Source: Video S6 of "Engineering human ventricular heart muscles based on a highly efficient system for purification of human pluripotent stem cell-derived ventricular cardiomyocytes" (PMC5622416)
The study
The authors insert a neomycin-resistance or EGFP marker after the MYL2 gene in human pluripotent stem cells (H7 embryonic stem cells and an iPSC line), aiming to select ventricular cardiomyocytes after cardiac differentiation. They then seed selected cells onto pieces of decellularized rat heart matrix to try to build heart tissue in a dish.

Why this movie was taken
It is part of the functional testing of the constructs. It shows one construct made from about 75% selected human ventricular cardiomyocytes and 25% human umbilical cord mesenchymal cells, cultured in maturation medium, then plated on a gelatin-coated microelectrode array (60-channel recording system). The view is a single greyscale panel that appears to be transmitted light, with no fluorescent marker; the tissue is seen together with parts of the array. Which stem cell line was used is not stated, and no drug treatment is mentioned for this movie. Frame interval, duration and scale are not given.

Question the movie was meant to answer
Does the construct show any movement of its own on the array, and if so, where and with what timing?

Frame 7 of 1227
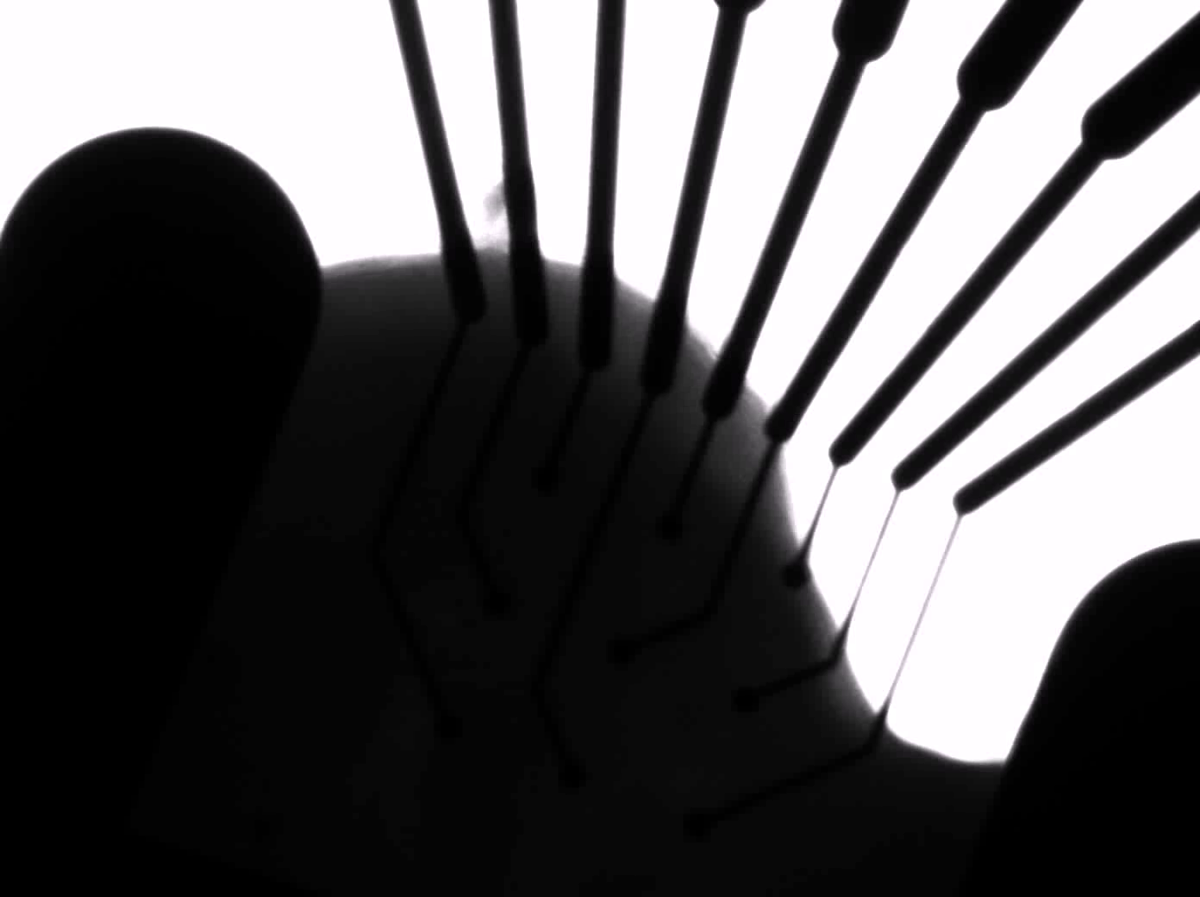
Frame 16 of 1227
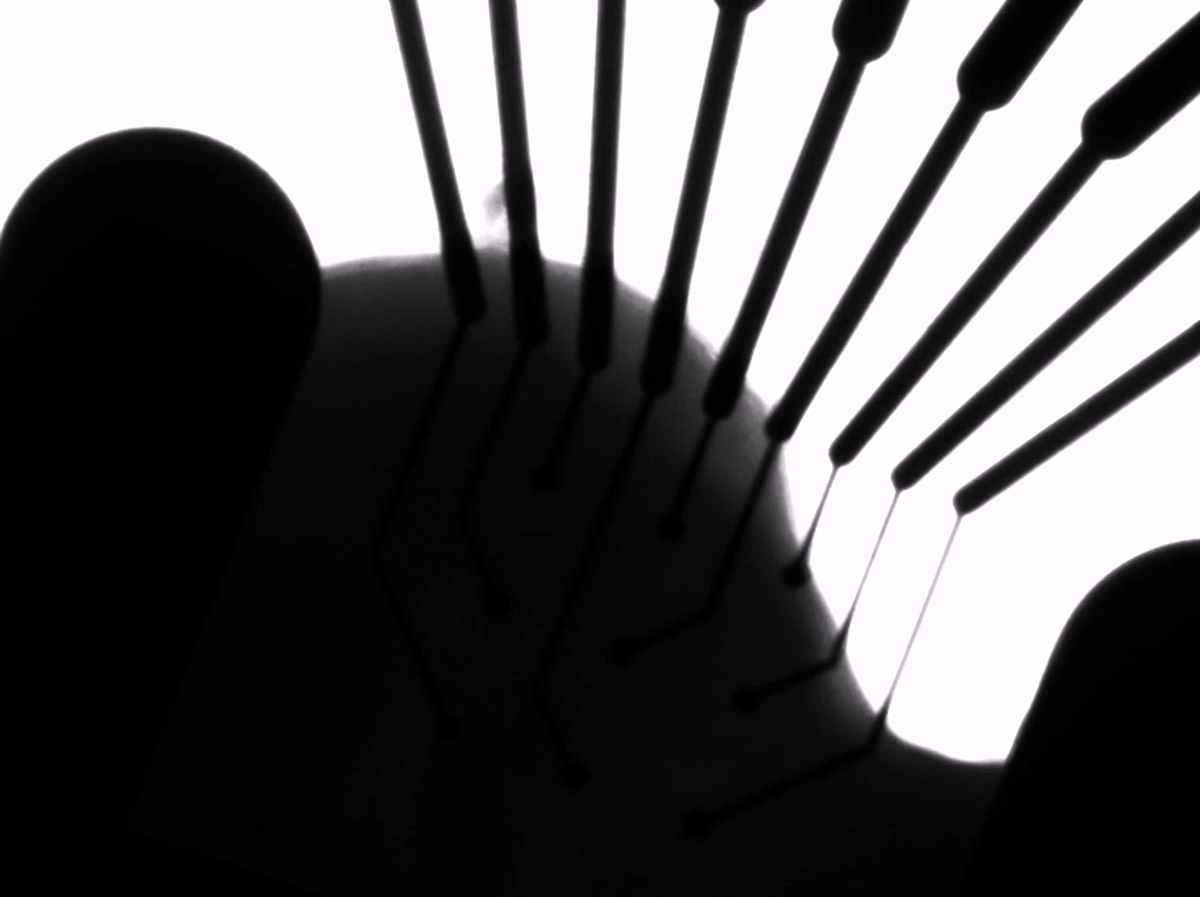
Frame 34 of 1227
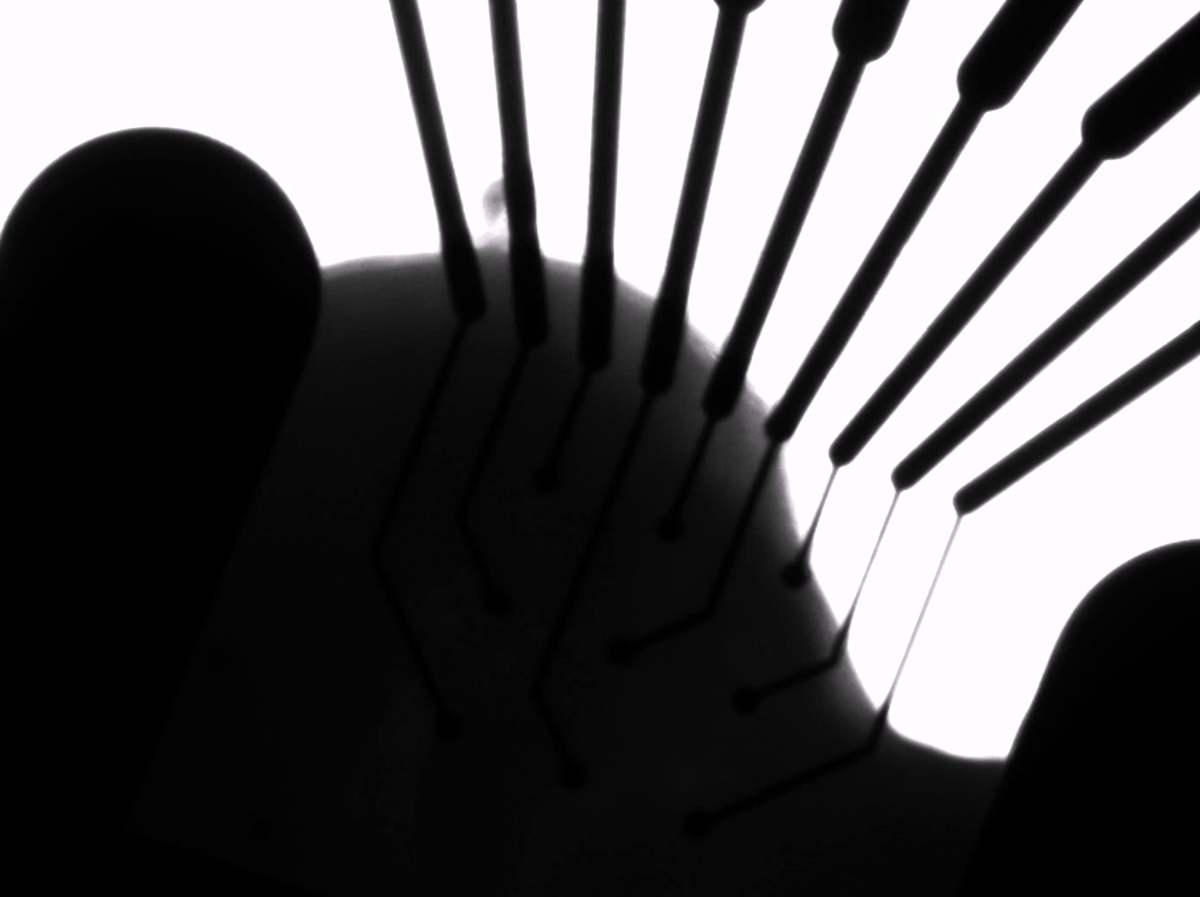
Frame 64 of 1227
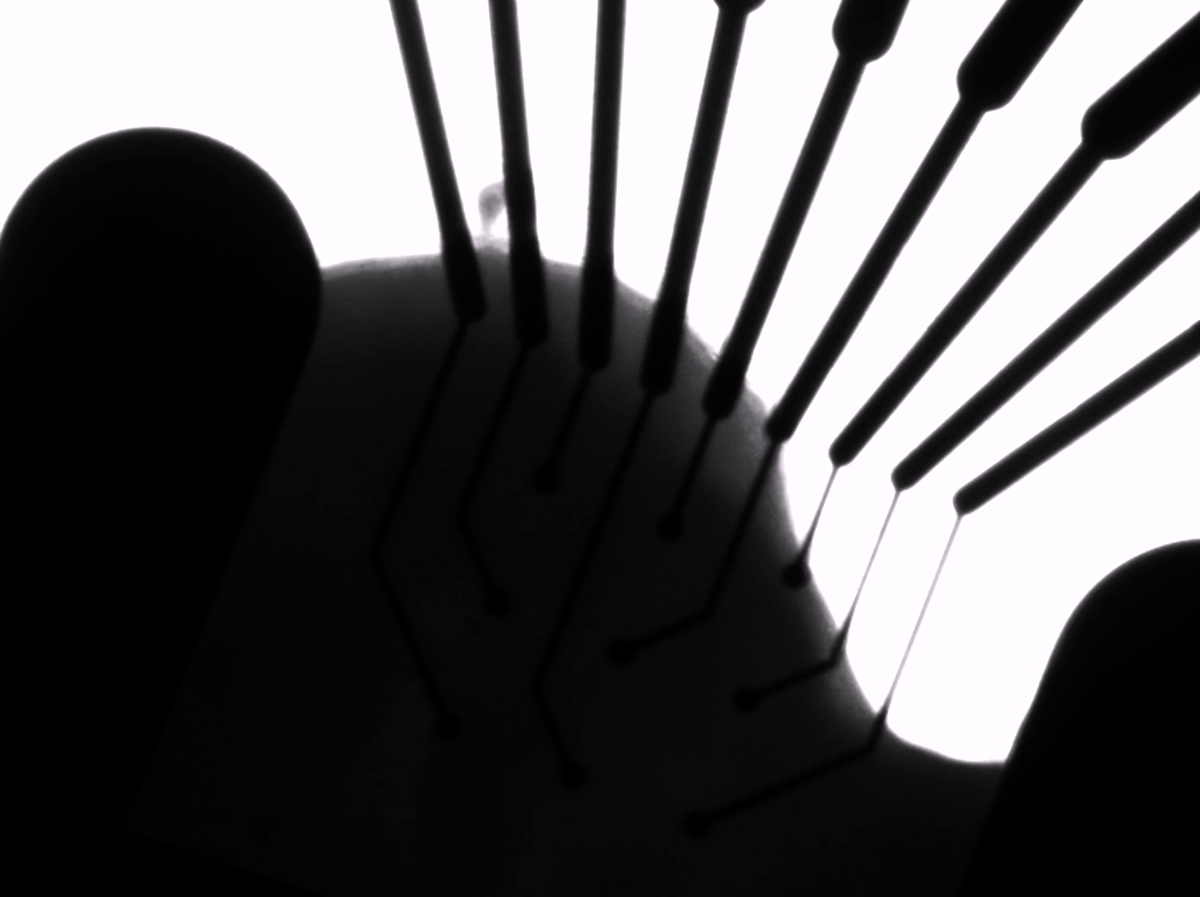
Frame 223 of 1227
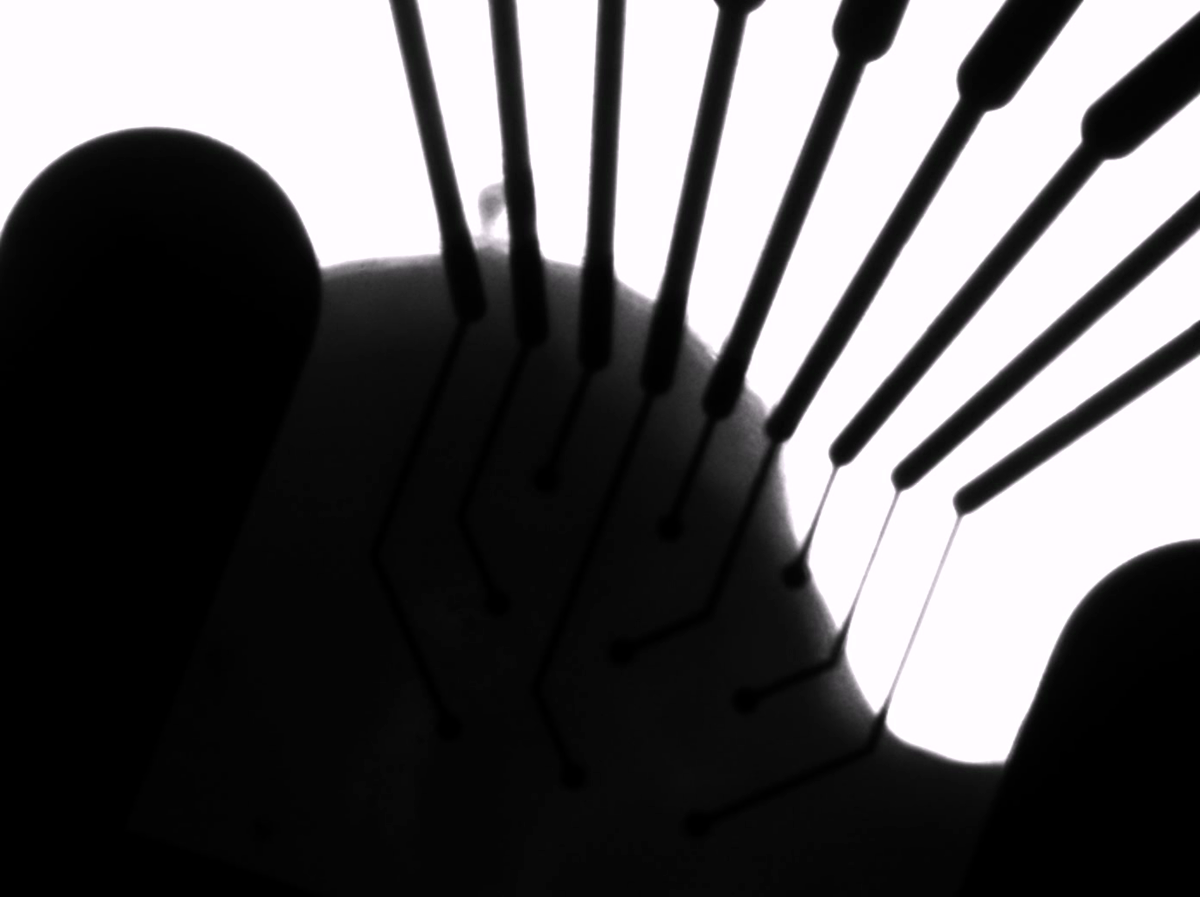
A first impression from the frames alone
The upper and lower edges follow the same beat out of step, with the upper edge leading both outward and back. Seen: in the opening beat the wisp and upper margin are already displaced at frame 7 while the concave margin is almost at rest. The concave margin advances only in the next exposure (frame 34), when the wisp has begun to return. At frame 316 the upper margin is again displaced relatively more than the lower. By frame 349 the upper margin has mostly recovered but the concave margin has given back only about a third. Frames 694, 979 and 1168 show the same recovery order. Inference: the lag in the opening beat is a noticeable part of an exposure interval, and most beats are seen contracted in only one exposure, so the lag is not small compared with the twitch. Known: electrical spread through well-coupled ventricular muscle is normally short compared with a twitch. Slow conduction across a junction diluted by mesenchymal cells, or passive pulling of softer, viscous tissue, are therefore both worth testing. Each beat samples a different unknown phase, so the order rests on few exposures.

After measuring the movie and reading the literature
Parts of a beating tissue move in turn
In one piece of lab-grown human heart muscle, the left part of the upper edge finishes each of five beats slightly before the lower edge, and starts earlier in the two beats where the start was caught, but the movie cannot say whether slow electrical spread or uneven pulling is the reason.

What is missing comes first: there is no electrode timing, time base, scale or second construct, so the cause of what follows is untested.

A well-coupled piece of heart tissue should shorten almost as one. The first reader thought the upper edge of this construct ran ahead of its lower edge. For one stretch of each edge the pixels agree. The movie holds 39 exposures and five beats, and fixed parts of the array stayed within 0.08 px. In the opening exposure the left upper edge was displaced 1.23 px and the concave edge 1.01 px; at frame 349 they were at 0.55 and 2.34 px. This swap appears at 3 of 3 grey levels, and no single shared movement gives it. Normalised, all 8 of 8 moving exposures have the predicted order, against a resting scatter of 0.018. Early return is seen in 5 of 5 beats. Early advance is seen in the 2 beats with a rising picture, so a complete loop is seen in 2 of 5. The three peak exposures disagree in sign.

"Upper before lower" is too simple. In a brightness map, early timing appears in 24 of 31 upper patches, 12 of 13 right-shoulder patches and 0 of 22 lower patches. The middle upper margin is not early in 3 of 3 patches in its outer row, although one patch just below it is. Edge tracking there, and just beyond, is mixed: early at 1 of 3 grey levels for each patch.

Compression is excluded by steady values through each hold. A slow row-by-row camera fits the top-to-bottom trend. The same-row differences speak against it, but they rest on brightness patches, so I keep it at about 7%. Time-reversed strobing would change who leads; the abrupt rise and slow tail make it unlikely.

The fitted lag is 0.10-0.15 exposure, roughly 12-18% of pulse length, if both regions contract for equal times. Lags from 0.05 to 0.5 are not excluded otherwise. That does not show the lag is large compared with the twitch. Uneven pulling in a patchy construct and sequential activation both remain; I favour the first, as inference. The paper's patchy staining suits either.

In what I read, the source paper says the constructs beat and respond to drugs, with single traces. The kind of effect is known: in cardiomyocyte sheets on an array, contraction began at multiple sites and relaxation in another order. What remains new is one low-resolution example in a matrix-based construct. Electrode activation times or fast imaging would settle the cause.

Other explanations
1) Rolling shutter reading from bottom to top. For: upper-lower and flank-concave differences grow roughly with image row, which is what it predicts; the camera is unknown. Against: in the same rows (y 255) 4 of 4 patches at x 305-395 are early and 0 of 3 at x 545-605 for f7/f349, and right-shoulder rows lead more than those middle-upper rows. Weak point: edge tracking in that middle stretch (U2) gives early at 1 of 3 grey levels, so the same-row test rests on brightness patches. About 7% as sole cause; may contribute to the lag.
2) Compression. Against: values stay steady through each hold, across refreshes; only f7 is soft and f10-31 give similar values. About 1%.
3) Blended exposures or nonlinear edge brightness. For: concave-edge blur reaches 1.8 px in the f316 exposure, 1.4 in f1138 and 1.0 in f949, so movement occurs within an exposure. Against: falling exposures shift evenly over grey levels at the concave edge (spread 0.3 px or less), and a monotone distortion cannot swap f7 and f349. Patch brightness is not strictly displacement. About 3%.
4) Time-reversed strobing. For: Fig. 8 baseline of about 48-65 beats/min does not match such sparse beats if playback is real time. Against: abrupt rise and slow tail, uneven spacing. About 5%; would reverse the leader, not remove the asynchrony.
5) Rocking or pivoting movement. U1 and C2 have nearly equal vertical normals, so a single rotating translation is excluded, but a moving pivot is not; it is a form of the mechanical explanation.
6) Slow conduction through mesenchymal-diluted tissue: fits a pure shift; no electrical measurement. About 0.26 overall.

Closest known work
Nearest, PMC7511828 (passages opened): hiPSC-cardiomyocyte sheets on a microelectrode array; excitation spread one way, contraction started at multiple sites with various excitation-contraction intervals, relaxation followed another order. Same: regional order within a spontaneous beat. Differs: monolayer, fast motion vectors and electrical data. What is left as new is only the setting: one 3D construct on decellularized matrix with mesenchymal cells, few exposures.
PMC8828044 (opened): end-paced human engineered heart tissue, calcium wave about 0.16 m/s; electrical, paced.
PMC4585316 (opened): murine stem-cell cardiomyocyte strands at 5.5 cm/s, mixtures slower than primary cells; bears on slow conduction, not motion.
PMC13492994 (opened): asynchrony and heterogeneity metrics for hiPSC microbundle videos.
PMC7904933, PMC7113375, PMC5081362 (abstracts only): non-myocytes coupled to myocytes affect or slow conduction.
PMC7031392 (opened): circulating waves in rings; not directly comparable.

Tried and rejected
A grouped fit with an exposure index off by one was discarded and corrected in a check. One fit returned no output. Interior tissue could not be tracked: some blocks constant black, the remaining traces not used. Edge patches F1 and F2 were dropped (leads cross the edge). Edge patches U2 and U3 give mixed order across grey levels, so the firm edge claim is restricted to U1 against the concave edge. Rolling shutter is reduced, not excluded. Converting lag to speed was abandoned: no time base or scale.

